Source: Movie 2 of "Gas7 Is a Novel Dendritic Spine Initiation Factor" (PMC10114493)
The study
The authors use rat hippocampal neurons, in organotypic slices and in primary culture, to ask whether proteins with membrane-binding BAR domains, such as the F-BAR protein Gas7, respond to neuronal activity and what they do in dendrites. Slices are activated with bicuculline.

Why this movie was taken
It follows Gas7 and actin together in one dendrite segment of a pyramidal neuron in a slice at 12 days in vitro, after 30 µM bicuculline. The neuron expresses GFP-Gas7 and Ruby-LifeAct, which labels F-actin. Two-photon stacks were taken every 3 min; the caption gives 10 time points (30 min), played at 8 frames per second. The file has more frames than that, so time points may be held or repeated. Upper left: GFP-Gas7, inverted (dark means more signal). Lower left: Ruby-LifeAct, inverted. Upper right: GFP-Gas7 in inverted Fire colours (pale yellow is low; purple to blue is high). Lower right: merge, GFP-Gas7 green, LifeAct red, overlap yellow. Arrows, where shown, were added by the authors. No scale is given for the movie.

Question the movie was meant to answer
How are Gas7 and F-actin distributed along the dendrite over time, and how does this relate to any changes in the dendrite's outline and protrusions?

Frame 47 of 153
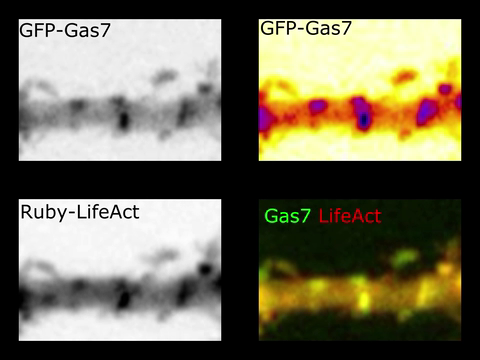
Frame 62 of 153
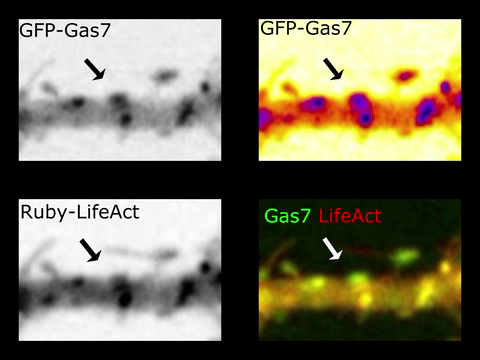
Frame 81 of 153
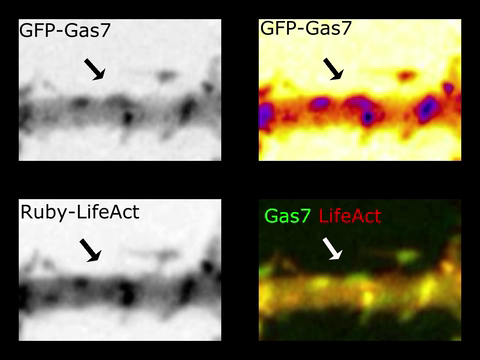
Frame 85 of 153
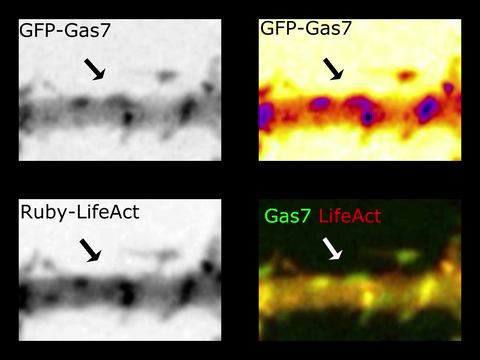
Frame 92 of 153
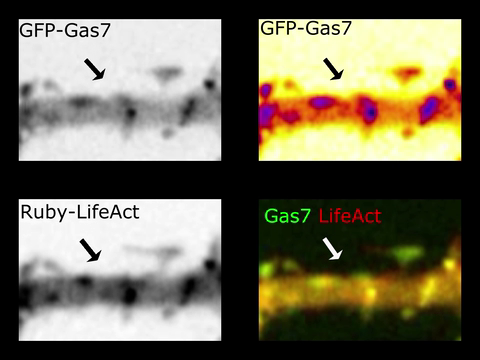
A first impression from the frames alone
Gas7 builds up twice at the same membrane: the first, larger build-up aborts, and the second is followed by a protrusion. Seen: a Gas7-rich patch becomes distinct (frame 47), peaks as a bulge (62), flattens to an arc (81) and shrinks (92). It rebuilds (108), and a thin protrusion stands there at 123. The largest Gas7 accumulation did not give the outgrowth, so patch size alone does not predict success. Inference: Gas7 may repeatedly prime membrane, with a second factor (actin nucleation, N-WASP activation, membrane tension) deciding whether a protrusion forms. A spine tilting out of and back into view could mimic part of this.

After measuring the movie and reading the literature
Gas7 patch swells, fades, then a filopodium appears
At one spot on one nerve-cell branch, a patch of the protein Gas7 swelled and shrank back without producing anything, and later a thin protrusion appeared at about the same place with no measurable second build-up in the image just before it.

The claim needs two Gas7 build-ups at one site, the first larger and failing, the second coming before a filopodium. The second part failed its test. In ten real time points 3 min apart, Gas7 at the eighth (frames 108-122, the supposed rebuild) does not exceed the seventh by 2 SD in any of 1050 fixed or 420 core-following rim windows. These windows overlap and all come from one site, so they show robustness, not replication. The outline does look slightly more peaked, and one smoothed maximum is marginally higher (1.70 against 1.62). Gas7 rises clearly only at the ninth time point, when the filopodium already stands.

The first part is seen: Gas7 rises above its starting level at the fifth time point in 755 of 1050 and 350 of 420 windows, the outline bulges by about 0.3 µm, and the signal is back at baseline by the seventh (1.53x). The Gas7/LifeAct ratio rises too. The site was already Gas7-rich at the start.

Three results narrow even this. A neighbouring patch about 40 px away, without a protrusion, rises and falls in step (r=0.72, chosen after inspection; 0.28 with the first time point), and subtracting it leaves no clear double cycle. A third patch rises at the ninth time point as well. And whether the first accumulation is larger than the one at outgrowth depends on the metric: larger in 786 of 1050 and 390 of 420 windows, but smaller by smoothed maximum and by box excess. So 'patch size does not predict success' cannot be drawn from this one event.

Cause is untested. A volume marker, the 3D stacks, 5-10 s sampling and counts of failing patches are all missing. Rim LifeAct was highest at the failed bulge and lowest just before outgrowth, which does not favour prior F-actin as the switch at this site. Tilt of one protrusion is not excluded; roll of the dendrite is not supported.

Fig 1E prints this site at 27, 33, 42 and 45 min; the frames between 33 and 42 min, where the bulge fades, are not shown. Movie 1 has one patch that fades and partly returns without obvious outgrowth; Movies 3 and 4 were not scored. Sites that are 'either initiated or aborted' are already described in dendrites (PMC4381785), and F-BAR puncta that never join a filopodium in growth cones (PMC11006392). What remains is one possible Gas7 example.

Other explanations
1) Common-mode change (focus, scaling, shared flank denominator) or a dendrite-wide Gas7 pulse as the main cause of the intensity cycle: about 0.2. For: left patch r=0.72, site-minus-left has no clear double cycle, right patch rises at tp9. Against: edge sharpness has no matching cycle, right patch does not follow the first cycle, the outline bulge is local.
2) Two true cycles, the second one brief and between 42 and 45 min: about 0.15. For: Fig 2B shows bulge to filopodium in 75 s; peaked outline at tp8; free maximum 1.70 vs 1.62. Against: 0/1050 and 0/420 windows show a rise by 2 SD at tp8.
3) Roll of the dendrite or tilt of a protrusion into view: about 0.1. For: only a 2D projection; core depth from the Gas7 edge shifted at tp8-10. Against: with LifeAct edges the three landmarks keep their depth with no consistent roll. Tilt of one protrusion is not excluded.
4) Re-extension of the process seen close by at tp1-2: about 0.05; its base lies about 12 px to the right of the later filopodium relative to the core.

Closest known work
Nearest: PMC4381785 (opened): dendritic nodes in hippocampal neurons are 'nascent filopodia sites, where filopodia formation is either initiated or aborted'; 83% of new protrusions come from them. Same: abortive sites and a BAR protein at them. Differs: ArhGAP44 (an inhibitor), not Gas7. What is left as new: one Gas7 bulge that regresses at a site that later forms a filopodium.
PMC11006392 (opened): TOCA-1 F-BAR puncta in growth cones; 46% persist away from filopodia (107 puncta), intensity peaks about 10 s before emergence. Same kind, other protein and compartment; shows that 3-min sampling can miss priming.
PMC10114493 (source, opened): same event shown as bulge then filopodium, regression not mentioned.
PMC8468246 (review, opened): MIM proto-protrusions need actin polymerization for outgrowth.
PMC10132759, PMC6802115 (abstract openings only): GAS7 assembly; not dendrites.

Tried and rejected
Core-anchored bands and box-excess metrics: the tp8 result depended on box placement, so tested over 1050 fixed and 420 core-following windows in the straightened dendrite. Dendrite roll: suggested by core depth in a check, gone with LifeAct edges. Movie 1 red panel as volume marker: red follows green almost proportionally at sampled sites, so unusable. Absolute intensity: display is clipped in most time points (arrows and labels add to the clipped area). Size of the first against the tp9 accumulation: metric-dependent, so dropped as a firm claim.

